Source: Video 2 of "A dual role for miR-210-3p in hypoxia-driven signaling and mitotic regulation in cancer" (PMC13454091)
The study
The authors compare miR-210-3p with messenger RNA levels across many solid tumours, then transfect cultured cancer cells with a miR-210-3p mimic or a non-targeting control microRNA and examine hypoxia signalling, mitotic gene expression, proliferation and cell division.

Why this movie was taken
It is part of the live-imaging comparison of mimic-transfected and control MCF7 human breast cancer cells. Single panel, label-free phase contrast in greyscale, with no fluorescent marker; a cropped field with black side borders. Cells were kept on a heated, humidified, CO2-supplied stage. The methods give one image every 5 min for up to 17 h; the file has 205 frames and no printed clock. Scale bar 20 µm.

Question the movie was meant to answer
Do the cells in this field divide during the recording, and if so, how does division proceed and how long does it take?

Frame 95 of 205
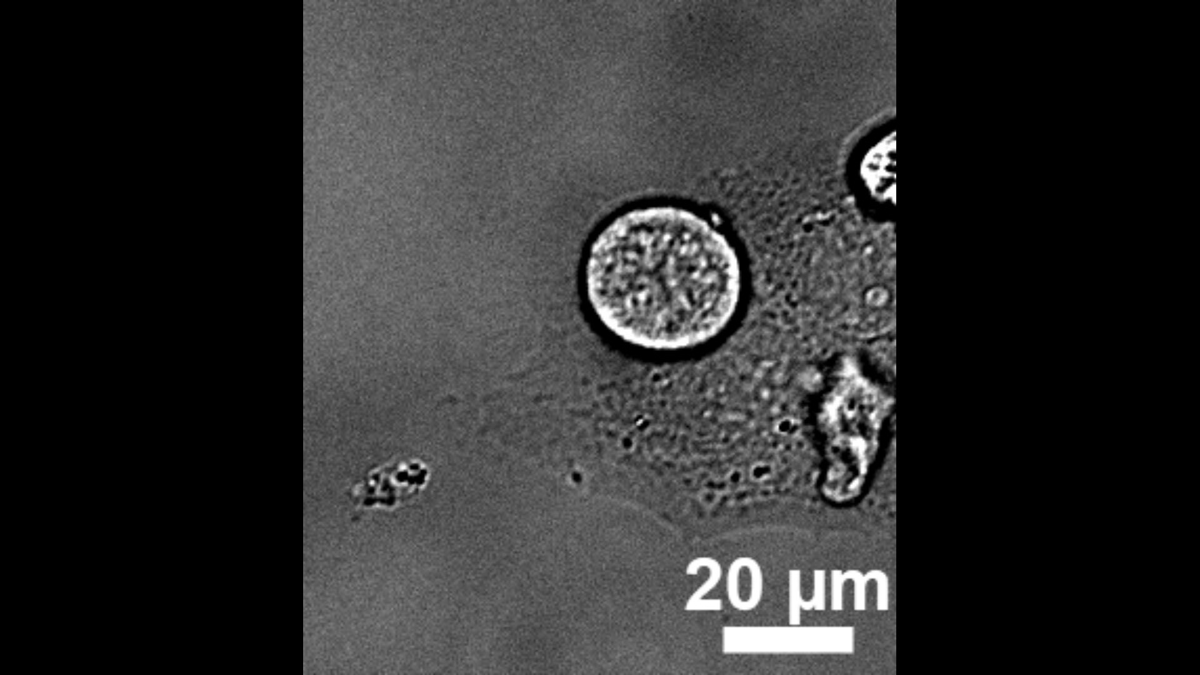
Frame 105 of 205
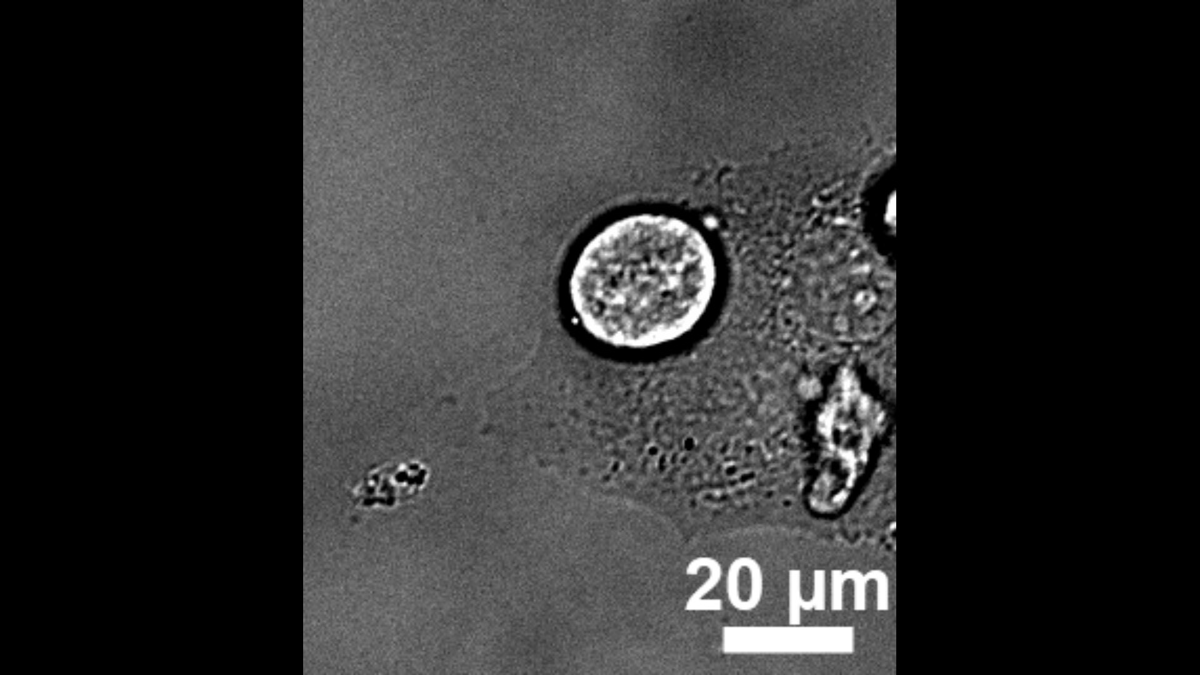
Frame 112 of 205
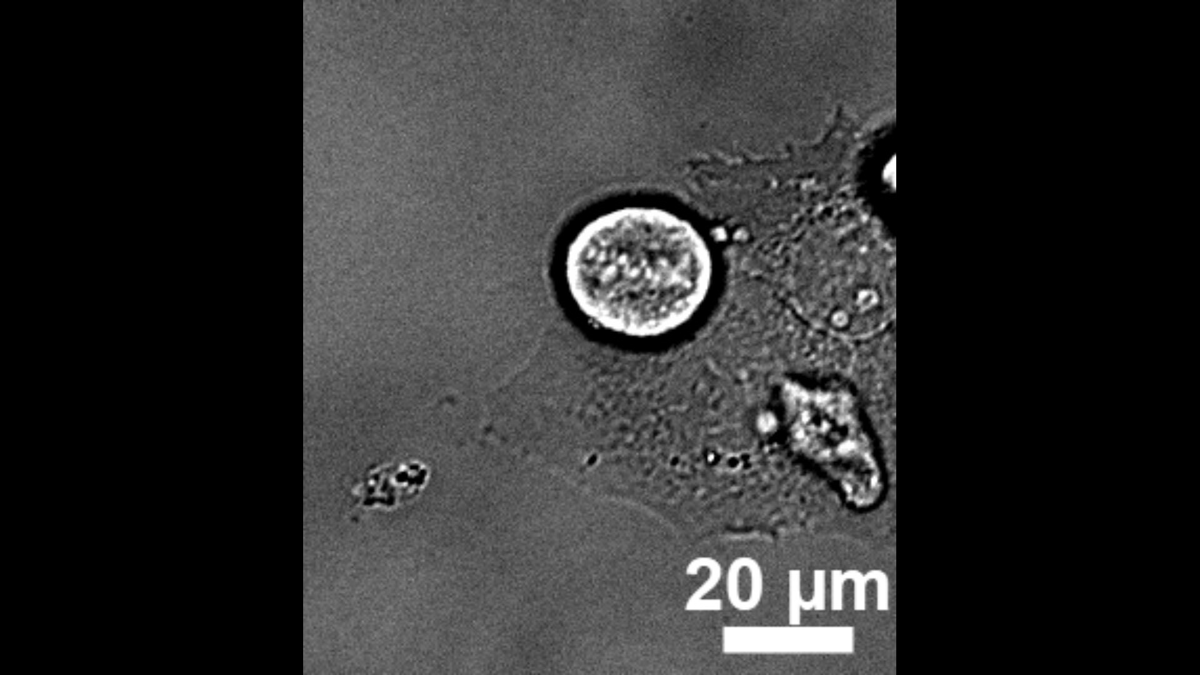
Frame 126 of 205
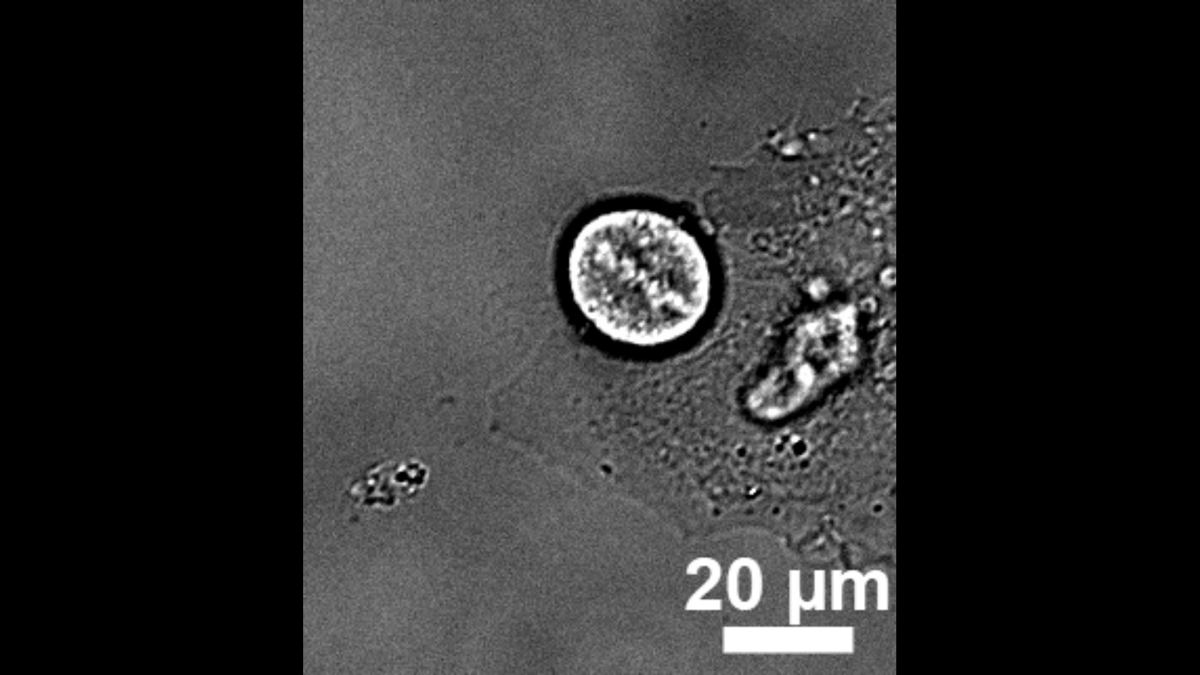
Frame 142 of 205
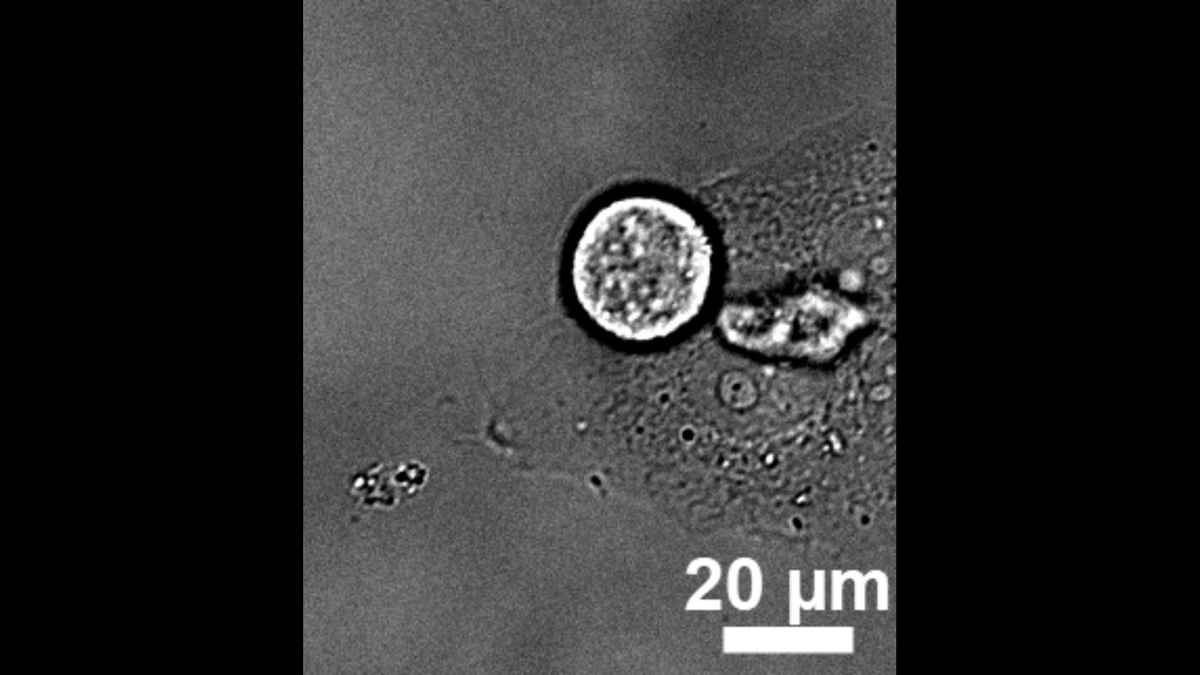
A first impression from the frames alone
Transverse granule band forms, persists for about 2.5 h, then disperses without anaphase. Seen: granules are scattered at frames 94-100, gather along a diameter by 105, form a clear band at 111-112, loosen at 117, are distinct again at 126 and are dispersed by 135. No furrow follows. Inference: a metaphase plate may have formed and later scattered through cohesion fatigue, which would separate 'cannot align' from 'aligned but cannot start anaphase'. A tilted plate, or the small focus shift near frame 136, could mimic part of the loss.

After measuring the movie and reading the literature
Chromosome plate appears, turns, and vanishes without division
In one breast cancer cell, probably carrying extra miR-210, the chromosomes seem to line up for about two and a half hours while the line slowly turns, then the line disappears from view and the cell stays round and undivided for nearly six more hours.

What cannot be decided comes first. The movie has no DNA, centromere or spindle label and no depth information, and it follows one rounded adherent cell. Cause, mechanism and recurrence are untested, and that the cell received the mimic is inferred from the order of the supplements and the normal divisions in the other movie.

A cell entering mitosis normally rounds up, gathers its chromosomes into a plate, and splits soon afterwards. This cell appears to do the first two only. Coarse granules gather into a band at about frame 104 and stay until about 134. A band score is 0.79 in that interval, against 0.38 before and 0.36 after, with almost no overlap. The band is central, keeps a coherent direction along the cell's long axis, has fine-textured flanks, and turns by about 55 degrees before turning faster.

The control movie tests what the band is. In 3 of 3 divisions scored, the same band appears shortly before the furrow and lies roughly across the later division axis. There it lasts three to five frames; here thirty, about 2.5 h. A metaphase plate is therefore the likely reading, though still an inference.

How it ended is much less certain. The score falls at frames 134-135, before a focus step at 136, and 15 later frames with matching sharpness show no band, so focus is not the explanation. None of the 70 later frames shows a furrow. Several measurements go against gradual scattering: the band did not broaden, it was already rotating, the cell lost its elongation as it vanished, and the texture just afterwards resembles that before the plate formed. In two of three controls the score also dipped in the last frame before the furrow, so only the sustained absence matters. Against simple tipping, no coarse central disc appears and the band does not return in about 5.8 h. I put real breakdown at 50%, tipping at 38%. Cohesion fatigue is only one route to breakdown.

The paper reports long mitoses and misaligned chromosomes in fixed cells; its example cell is a different one that divides. In what I read and viewed, no plate forms and is then lost. Scattering with spindle rotation after prolonged metaphase is known under other perturbations, and miR-210-3p is already linked to PLK1 loss and mitotic arrest. What is left as new is one possible case in this setting. Chromosome and centromere imaging in 3D, in many mimic-treated cells, would decide.

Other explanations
1. Tipping to a face-on plate (about 38%). For: rotation quickens at 132-134, elongation is lost just then, the band stays narrow, and frames 138-159 have a smooth centre and coarse surround as at 89-100. Against: no sustained return in 61 scored frames, and a face-on plate should give a coarse centre, not the smooth one at 138-159 or the uniform texture later. Untested: needs 3D. Tipping followed by scattering is also possible.

2. Focus shift alone (about 4%). For: real step at 136. Against: score already falling at 134-135; 15 later frames with band-stage sharpness have no band.

3. Spindle collapse or pole splitting with cohesion intact (about 25%, inside the 50%). For: fixed miR cells show aberrant spindles and scattered DNA. Untested: no tubulin label.

4. Organelles, not chromosomes (about 10%). Against: 3 of 3 control bands preceded furrows roughly at right angles. No DNA label.

5. A few polar chromosomes never aligned and kept the checkpoint on. Compatible with the band and with Fig 7e; phase contrast cannot exclude it, and it would weaken 'aligned but cannot start anaphase'.

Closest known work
Nearest: PMC3149067 (opened in passages). Extended metaphase arrest by five perturbations, including CENP-E inhibition, leads to scattering of aligned chromosomes with partial cohesion loss, spindle rotation and long persistence in mitosis; 164+-50 min after NEBD in HeLa under CENP-E inhibitor. Same: plate, arrest, rotation, loss of plate, persistent rounding. Differs: histone label and cohesion shown there; rotation follows scattering there, precedes loss here. Left as new: the possible occurrence in one MCF7 cell probably given miR-210-3p mimic.

PMC4861912 (opened in passages): miR-210-3p targets PLK1 mRNA; cites He et al. for miR-210-3p causing aberrant spindles and mitotic arrest. No live plate loss in the passages read.

PMC7803464 (opened in passages): title finding is that Plk1-astrin association promotes plate formation and maintenance; a possible link through PLK1 only.

PMC3492190 and PMC5732777 (abstract openings only): cohesion fatigue under APC/C inhibition; premature cohesion loss under PARP inhibition.

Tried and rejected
Focus jump as sole cause: rejected by timing and by 15 focus-matched later frames. Random grain alignment: rejected by orientation coherence and AUC. Widening before loss: looked for, not found, which counts against gradual scattering. Loosening at 117: not a real break. Missed furrow: all 70 late frames viewed, none. First segmentation gave no output; first control segmentation failed at frames 90-96 and was replaced by circle fits and, for the third division, hand-placed ellipses and a hand-read axis, which are less objective. The second control plate was not obvious to my eye though the score rose. No live plate loss with miR-210 was found in four searches.

